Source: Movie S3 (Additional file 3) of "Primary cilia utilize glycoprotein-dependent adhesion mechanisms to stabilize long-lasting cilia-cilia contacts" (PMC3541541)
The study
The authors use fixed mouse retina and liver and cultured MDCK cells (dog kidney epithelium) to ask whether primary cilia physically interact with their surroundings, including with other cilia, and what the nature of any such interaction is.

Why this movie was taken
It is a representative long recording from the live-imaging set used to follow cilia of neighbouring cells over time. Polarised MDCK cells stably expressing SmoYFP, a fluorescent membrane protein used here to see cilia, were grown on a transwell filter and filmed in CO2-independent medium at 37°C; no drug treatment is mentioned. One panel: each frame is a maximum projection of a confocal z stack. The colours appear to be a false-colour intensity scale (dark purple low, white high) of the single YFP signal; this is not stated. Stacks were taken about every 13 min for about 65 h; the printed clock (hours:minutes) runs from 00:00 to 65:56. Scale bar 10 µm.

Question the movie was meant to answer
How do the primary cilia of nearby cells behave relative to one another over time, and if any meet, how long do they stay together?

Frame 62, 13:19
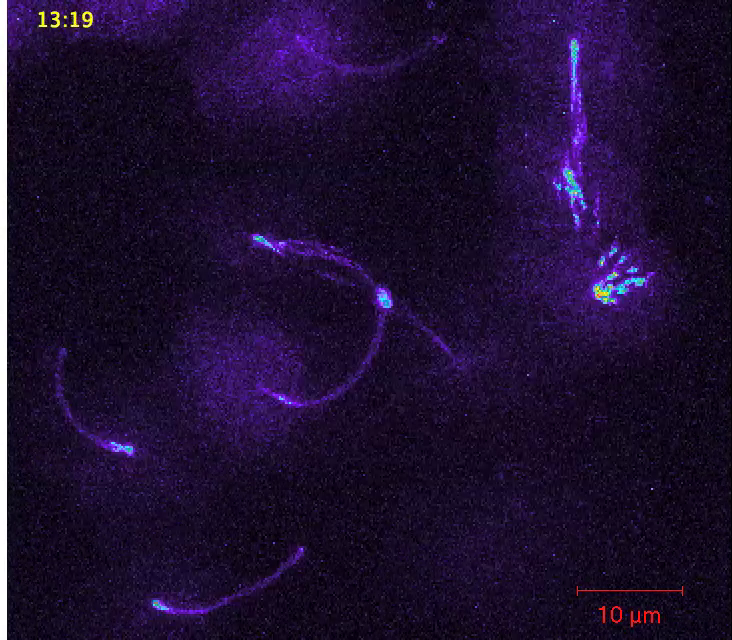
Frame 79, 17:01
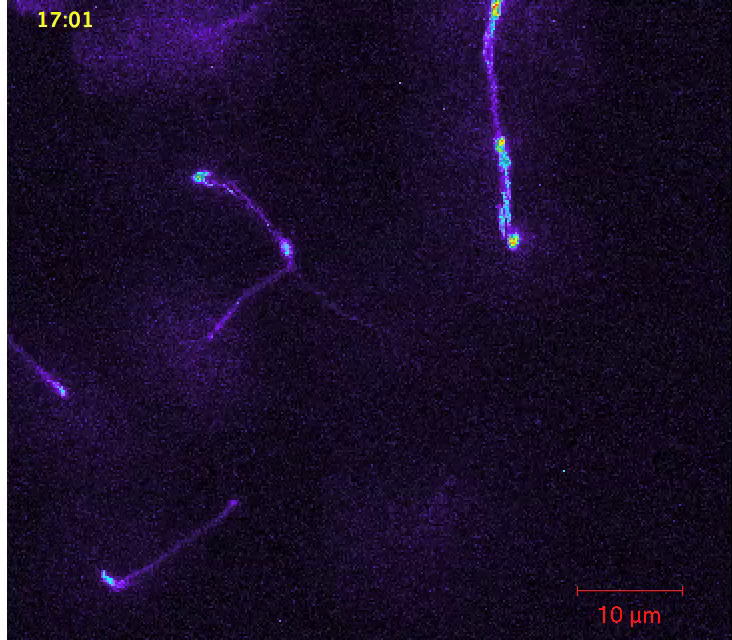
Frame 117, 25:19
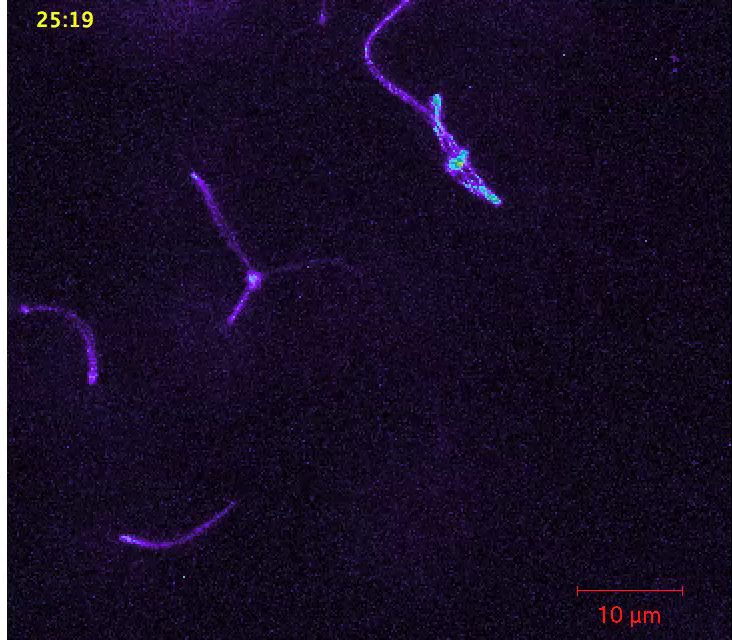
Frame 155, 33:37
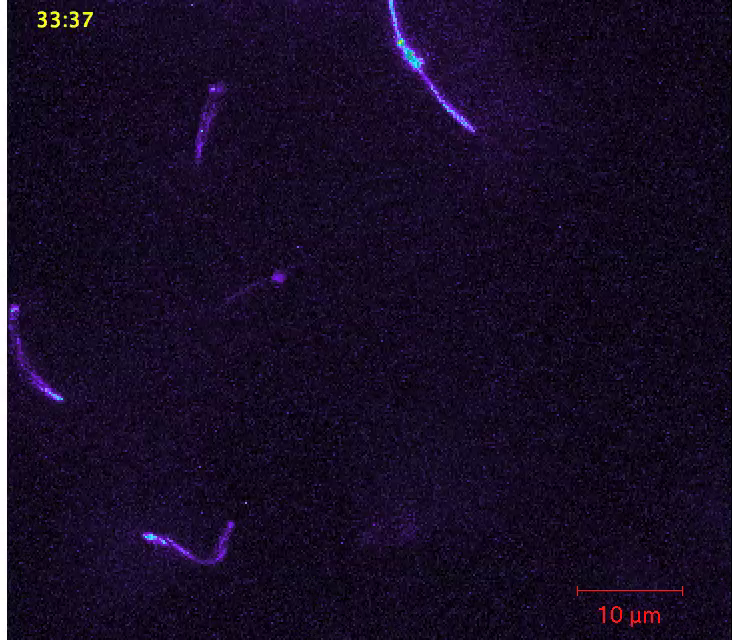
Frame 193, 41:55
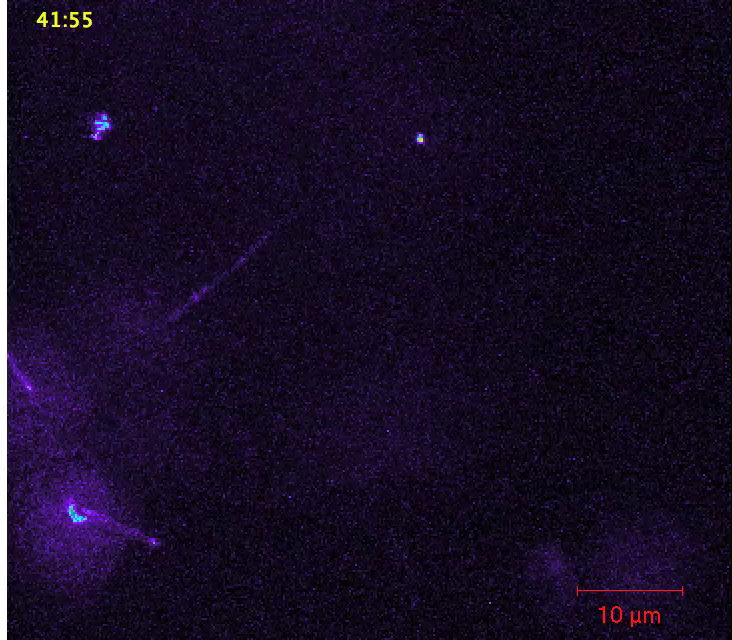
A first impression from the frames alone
The contact site carries a compact SmoYFP spot that outlasts one partner's departure. A spot brighter than the adjoining shafts marks the node by 13:06. It stays with the remaining pair at 28:09 after the upper cilium leaves. At 30:07 and 33:37 it looks like a knob at the end of the visible shaft, and weaker beads recur on the strand later. Adding the signal of three crossing shafts cannot be the whole cause, because it persists with two and sat about 2 µm from the fork at 17:01. Overlapping tips, a swollen tip, a trapped vesicle or local receptor accumulation remain possible. Smoothened is a signalling receptor, so accumulation at a contact would be a notable idea, but that is a guess.

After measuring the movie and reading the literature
Bright contact spot looks like swollen cilium tips
The bright spot where three cilia meet is real and outlasts one partner, but three other cilium tips in the same movie, measured while touching nothing visible, carry knobs of similar brightness, so swollen tips lying together are the simplest, though unproven, explanation.

No available test separates receptor gathering from swollen membrane here: there is one colour, no membrane dye and no bleaching. What can be tested is whether the spot exists and whether free tips look the same.

Three cilia on the left meet around 12-13 h and their meeting point carries a compact spot brighter than the shafts. It is present in all 30 frames measured from 57 to 164 and is not saturated. When the upper cilium is gone at frame 127, the spot stays with the remaining two. Its peak is about 333 units with three cilia and about 194 from frame 133 on. The first reader was right about what is there, and right that summed shafts are not the whole cause. Weak beads after frame 173 cannot be linked to it.

The first reader named bright free tip knobs as the refuting result. It came out mixed. Three of four cilia measured while touching nothing visible carry knobs (21 readings, median 202), and 10 of 10 late node readings fall within their range (136-337). The right cilium shows a faint knob before contact (frames 49-51, 54), and the spot becomes the end of the lower-left shaft when the right strand is invisible. So I favour swollen tips lying together, at about 70%. Which tip supplies the spot is inferred.

Several measurements go the other way. The right cilium at frame 44 had almost no knob (ratio 1.29). Relative to its shaft, the node exceeds every free tip in 7 of 12 two-cilium and 7 of 16 three-cilium readings; 8 of 16 three-cilium peaks exceed the brightest free tip, although two tips may add. The peak does not drop sharply at release. Faint, defocused shafts and an approximate intensity scale inflate ratios, but I cannot show that this is the whole reason. The free readings come from only three cilia, in frames chosen because the tip was visible.

Other movies do not decide it: of five opened, none shows a clear equally compact lasting node by eye, and my measurement there failed.

The source paper partly covers this: expanded membrane at one SEM point contact, a bead at the contact in Figure 3B, and a model with knobs on free and attached tips alike. It does not follow the spot. Ciliary bulbs are known elsewhere. What remains new is one node that keeps its spot for hours after a partner leaves; its cause is untested. A membrane dye alongside SmoYFP on free and touching tips would settle it.

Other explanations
(1) Local gain of SmoYFP or membrane at the contact beyond ordinary tip knobs: about 18%. For: the node/shaft ratios above every free-tip ratio (7 of 12 two-cilium readings); expanded membrane at one SEM point contact. Against: 10 of 10 late peaks lie within the free-tip range; faint, defocused shafts inflate the ratio. Receptor enrichment versus extra membrane is untested. (2) A trapped or shed vesicle: about 9%. For: loose specks occur (frame 127). Against: stays at the shaft end for many hours with tip-like brightness. (3) Pure crossing of shafts: about 3%. Against: brighter than its shafts and at times beside the fork. (4) Noise, saturation or colour-scale artefact: excluded for the spot's existence, not for exact ratios.

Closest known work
PMC3541541 (source, opened) is nearest: same cells, expanded membrane at a point contact, knobbed tips in the model; it does not follow the spot in time. What is left as new: one node whose spot stays for hours after one partner leaves. PMC7435257 (passages opened): membrane swellings (ciliary bulbs) on primary cilia, movable and often at the tip; no cilium-cilium contact in the passages read. PMC3541542 (commentary, opened): tip as specialised membrane, lasting pairings; no spot. PMC3736543 (keyword passages): Smo mostly diffuses in cilia (abstract); no contacts. PMC12570150 (abstract only, not opened): Smo can accumulate at distal tips in an IFT139 study in fibroblasts.

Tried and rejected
Ring sampling to count shafts around the node found too few arms, replaced by traced shafts. Frame 126 peak (593, ratio 7.0) rejected as a bright speck. Arc profiles in S9 were erratic (1.7-4.9) and the S6 part and the statistics crashed on a greyscale file; not used, so no p-values. Medians were taken from the values printed in a check. The node on the long right-hand cilium of the same movie was seen but not measured. Right-hand shafts were compared in 9 frames only.

